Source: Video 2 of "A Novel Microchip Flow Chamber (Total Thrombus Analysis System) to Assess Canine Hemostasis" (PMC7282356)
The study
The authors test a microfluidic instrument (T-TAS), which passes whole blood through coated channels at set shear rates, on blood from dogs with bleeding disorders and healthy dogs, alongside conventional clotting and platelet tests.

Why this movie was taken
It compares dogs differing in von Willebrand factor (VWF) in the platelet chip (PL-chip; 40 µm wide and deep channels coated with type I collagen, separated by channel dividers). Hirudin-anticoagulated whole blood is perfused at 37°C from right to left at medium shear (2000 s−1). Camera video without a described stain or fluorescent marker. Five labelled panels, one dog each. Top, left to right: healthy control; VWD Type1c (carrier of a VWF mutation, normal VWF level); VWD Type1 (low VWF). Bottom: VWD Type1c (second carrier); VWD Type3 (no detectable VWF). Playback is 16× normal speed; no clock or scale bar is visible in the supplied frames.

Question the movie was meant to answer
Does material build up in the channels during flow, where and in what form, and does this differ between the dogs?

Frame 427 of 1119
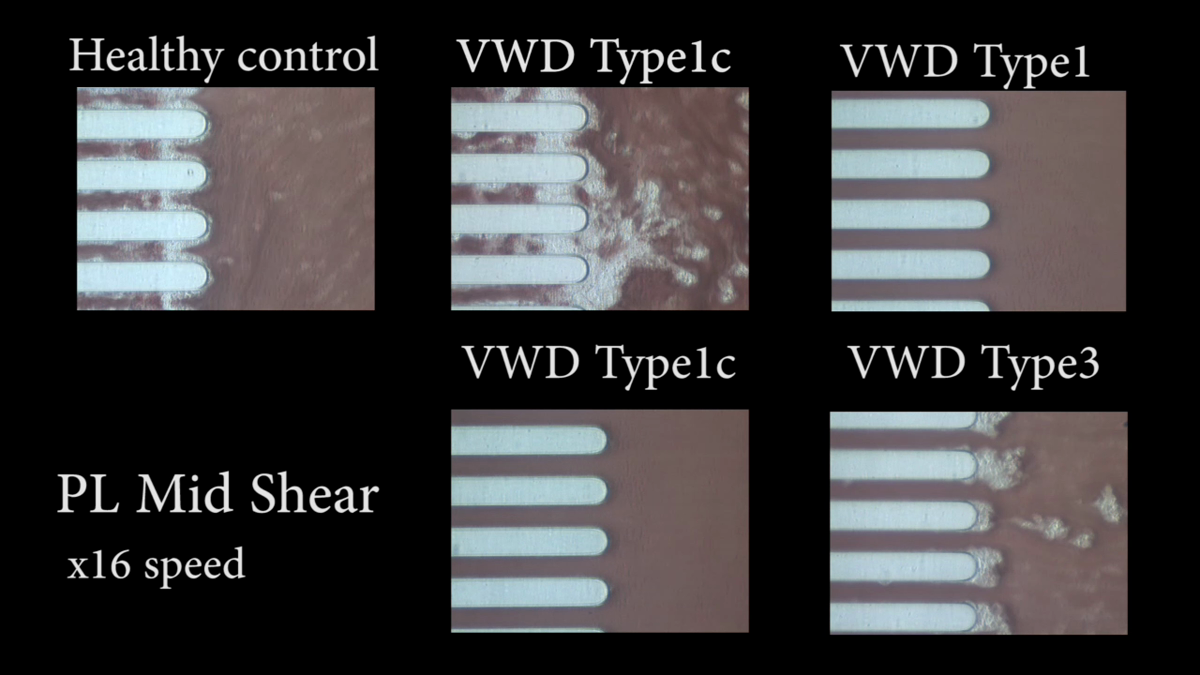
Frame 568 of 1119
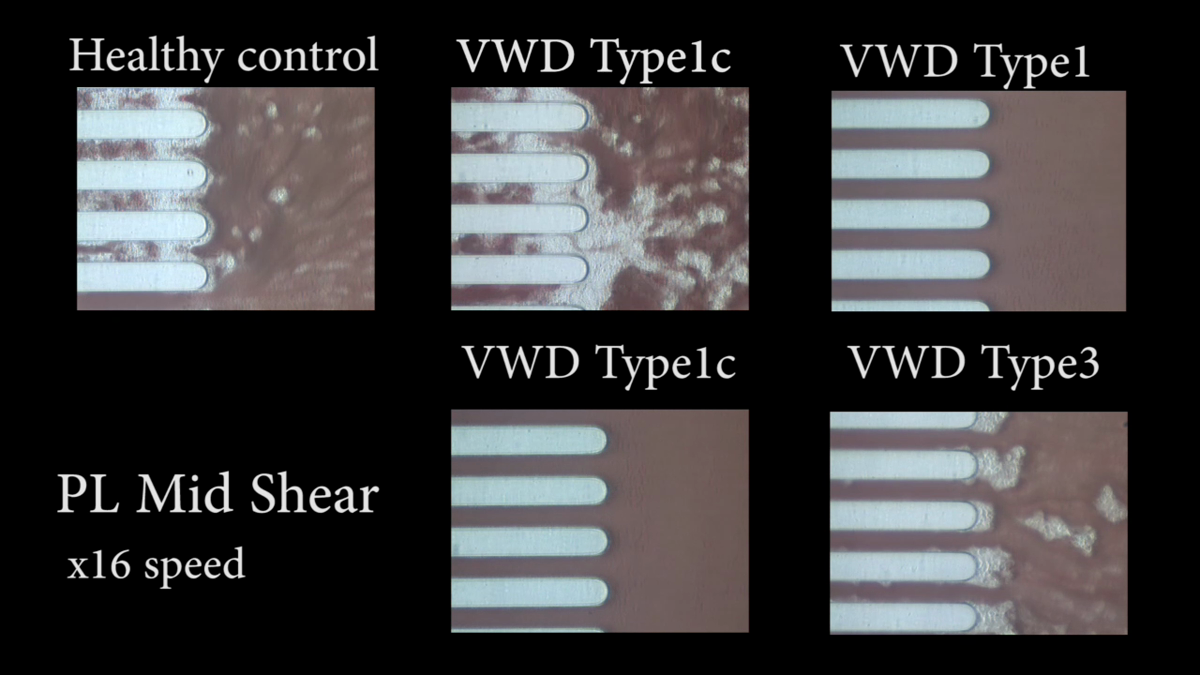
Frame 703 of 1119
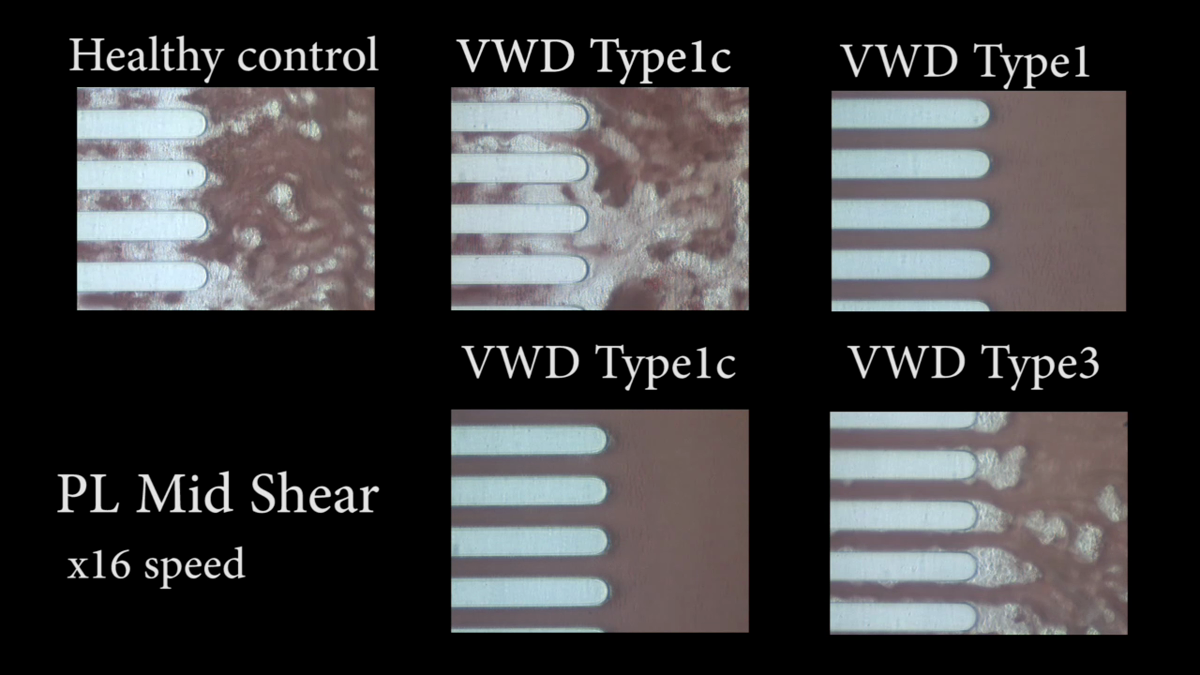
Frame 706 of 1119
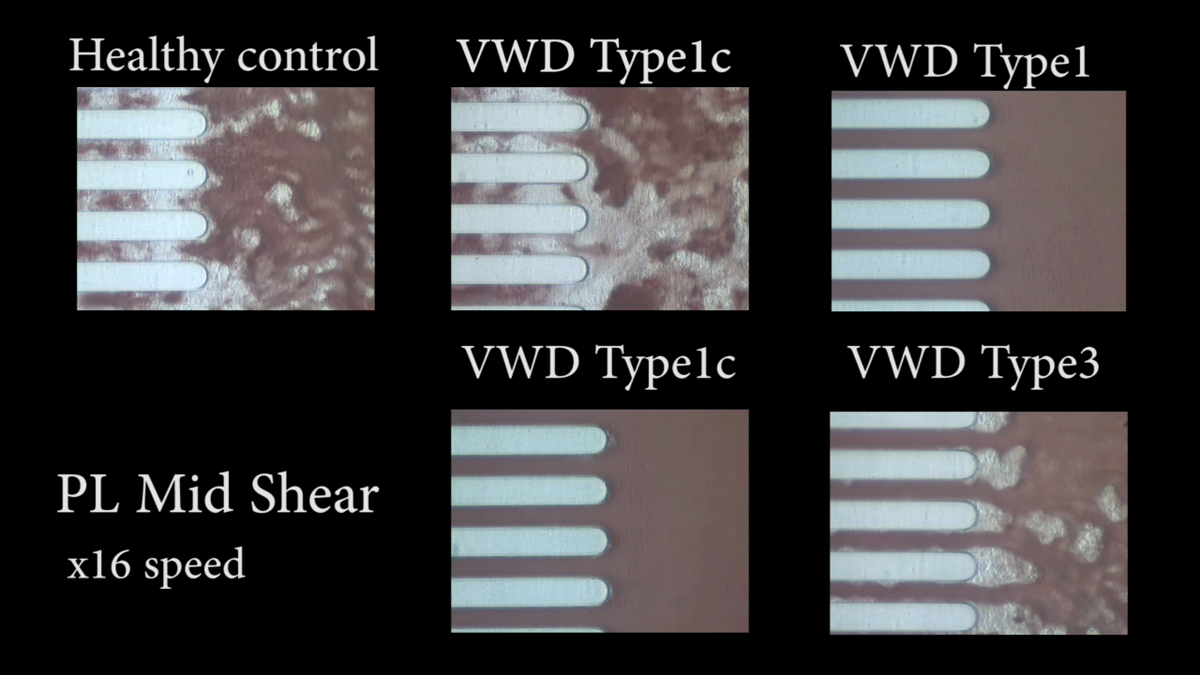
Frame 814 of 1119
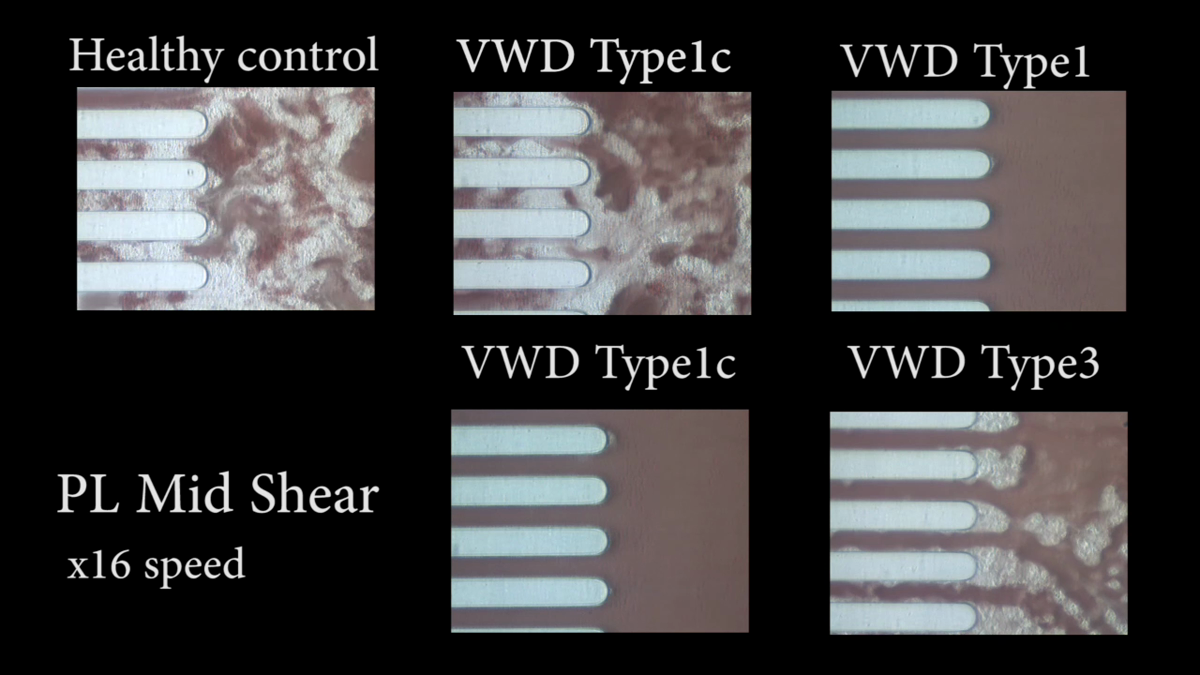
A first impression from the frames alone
Evenly spaced, curved streaks form in the inlet after a channel reopens, then break into separate clumps. Seen: after the control's lowest plug is lost, many nearly parallel pale streaks appear together in the lower inlet (574-606). They are curved, and their spacing looks fairly regular and smaller than the divider pitch. By 638-703 they have become thicker, beaded or separate clumps. The first carrier shows a comparable fan of spokes after its own lowest mouth opens (351), and these later become blunt clumps. Inference: converging flow may organise adhesion into lanes, for example because growing aggregates steer red cells between them and compete for platelets, or because VWF and platelets form strings along streamlines. A regular spacing would suggest self-organised growth instead of random collagen sites. Red-cell streaming or motion blur could produce part of the pattern.

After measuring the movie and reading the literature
Clots in the inlet follow redirected blood flow
When a plugged channel suddenly reopens, pale deposits in the wide inlet become streaks aimed at it and tend to gain material on their downstream sides (clear in the healthy dog, mixed in two carrier recordings), but their spacing is no more regular than chance and the later clumps are mostly earlier ones enlarged.

What went against the reading comes first. The downstream-gain claim was counted in three reopening events. Only the healthy dog passes every form of the test. In Video 1, spots marked just before release (371) gain no more downstream than upstream (14-19 of 32); in the Video 2 carrier the gain measured after realignment is not significant (9-11 of 15) and its placebo already trends the same way. Sign tests for pre-to-post gain are weak. I therefore lower the explanation to about 60%.

What is seen. In the healthy dog the lowest plug disappears between frames 551 and 553. Inlet texture then turns to converge on that mouth: misfit 0.77 to 0.20-0.25, against 0.29-0.32 for shuffled orientations. Pale curved streaks follow. They are deposits, not drifting blood: the pattern correlates 0.94-0.98 at zero shift over 8-18 frames and thickens. The same turning is seen in Video 1, where a middle mouth opens between 381 and 385 and misfit drops from 0.73 to 0.11-0.14; in the Video 2 carrier it holds only briefly.

Two parts of the first reading fail. Spacing of about 16-24 px is finer than the 51 px divider pitch, but gap variation (CV 0.18-0.43, 3-7 peaks) matches random textures. Nor do streaks simply arise and break up: 27 healthy spots at 543 mark later brightness (p 0.0015 at 565, 0.01 at 701), contrast was rising steadily beforehand, and in the one streak followed, beads present before release shift toward the mouth and at least two persist to 699, joined by new ones.

What release seems to change is direction. In the healthy dog, gain is downstream at 15 of 20 spots from before release, and 18-19 of 23 after realignment, with nothing in the pre-release placebo (10-12 of 25). Carrier pre-to-post (11/15) and Video 1 after realignment (22-24 of 28) agree; the failures above do not. Fresh deposition along new streamlines is the main rival.

Untested: that the material is platelets, that pressure expels plugs, and any VWF mechanism. Three recordings say nothing about VWD type.

The paper describes thrombi parallel and perpendicular to flow and plots saw-tooth pressure, but the passages read do not mention redirected growth. Flow-parallel growth is known, as is tether-to-bulb restructuring. What remains new is small: inlet deposits re-aimed when a neighbouring plug fails, shown fully in one event and partly in two.

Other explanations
1. Streaks are newly deposited along near-wall streamlines, not tails of seeds (about 20%). For: Video 1 pre-release spots at 371 do not predict downstream gain (14-19/32); sparse seeds; on-axis minus lateral gain mostly not significant. Against: seeds predict later brightness in healthy and beads persist in the one streak followed.
2. Self-organised lanes with preferred spacing (about 6%). For: neighbouring streaks look even, with dark lanes between. Against: gap CV within random null. Few gaps, so weak regularity is not excluded.
3. VWF-platelet strings drawn by converging flow (about 8% as main cause). For: rapid appearance. Against: no label; contrast rose smoothly through release. Not testable here.
4. Red-cell streaming, blur or optics (about 4% as main cause). For: inlet brightens at once at 553 (ROI 103.5 to 113.5); dark lines swing with flow. Against: bright pattern correlates 0.94-0.98 at zero shift and thickens. Likely explains the dark lines and brightness step.
5. Fixed collagen or chip texture (about 2%). Fine vertical lines are always present, but baseline-subtracted contrast rises 2.9 to 14.1 and orientation turns with flow.

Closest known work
Nearest: PMC10358939 (passages opened): aggregates in collagen-coated microfluidics tend to grow parallel to flow at low shear and perpendicular at high shear, on few experiments. Same: flow-aligned growth. Left as new: flow turned mid-run by loss of a neighbouring plug, with existing deposits re-aimed.
PMC6763557 (review passages opened): aggregation in downstream low-shear zones; filamentous platelet tethers restructure into bulbous stable aggregates. Same: downstream growth, thread-to-bulb change. Differs: single-platelet scale, stenosis.
PMC3806794 (passages opened): near-wall streams feed the aggregate; growing aggregates perturb streamlines. Differs: one stenosis, no fan.
PMC4682839 (passages opened): flow around thrombi on collagen; no redirected growth in passages read.
PMC10709842 and PMC5547037 (T-TAS), PMC6627598: nothing on inlet streaks in passages returned.
PMC5567343 (abstract opening only): VWF elongates under flow; bears on rival 3.

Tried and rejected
Frame-residual orientation as an independent flow meter: coherence 0.01-0.29 after release, so unusable; flow direction is therefore inferred from image texture and the open mouth, not tracers. First carrier convergence fit was spoiled by the bright panel edge, redone; after 327 the carrier fan centres near rows 106-138, not the lowest mouth. First inlet mean included black border, replaced. On-axis minus lateral gain mostly not significant, so tails are not proved narrow. Video 1 start frame 351 gave a positive result (20-22 of 29) but flow was still swinging (misfit changes 345-353), so 371 is the fair pre-release frame and it is negative. Cannot be run: platelet/VWF label, tracer beads, imposed flow switch. Not run: matching Figure 4A pressure teeth to release frames; bead tracking on more than one streak.

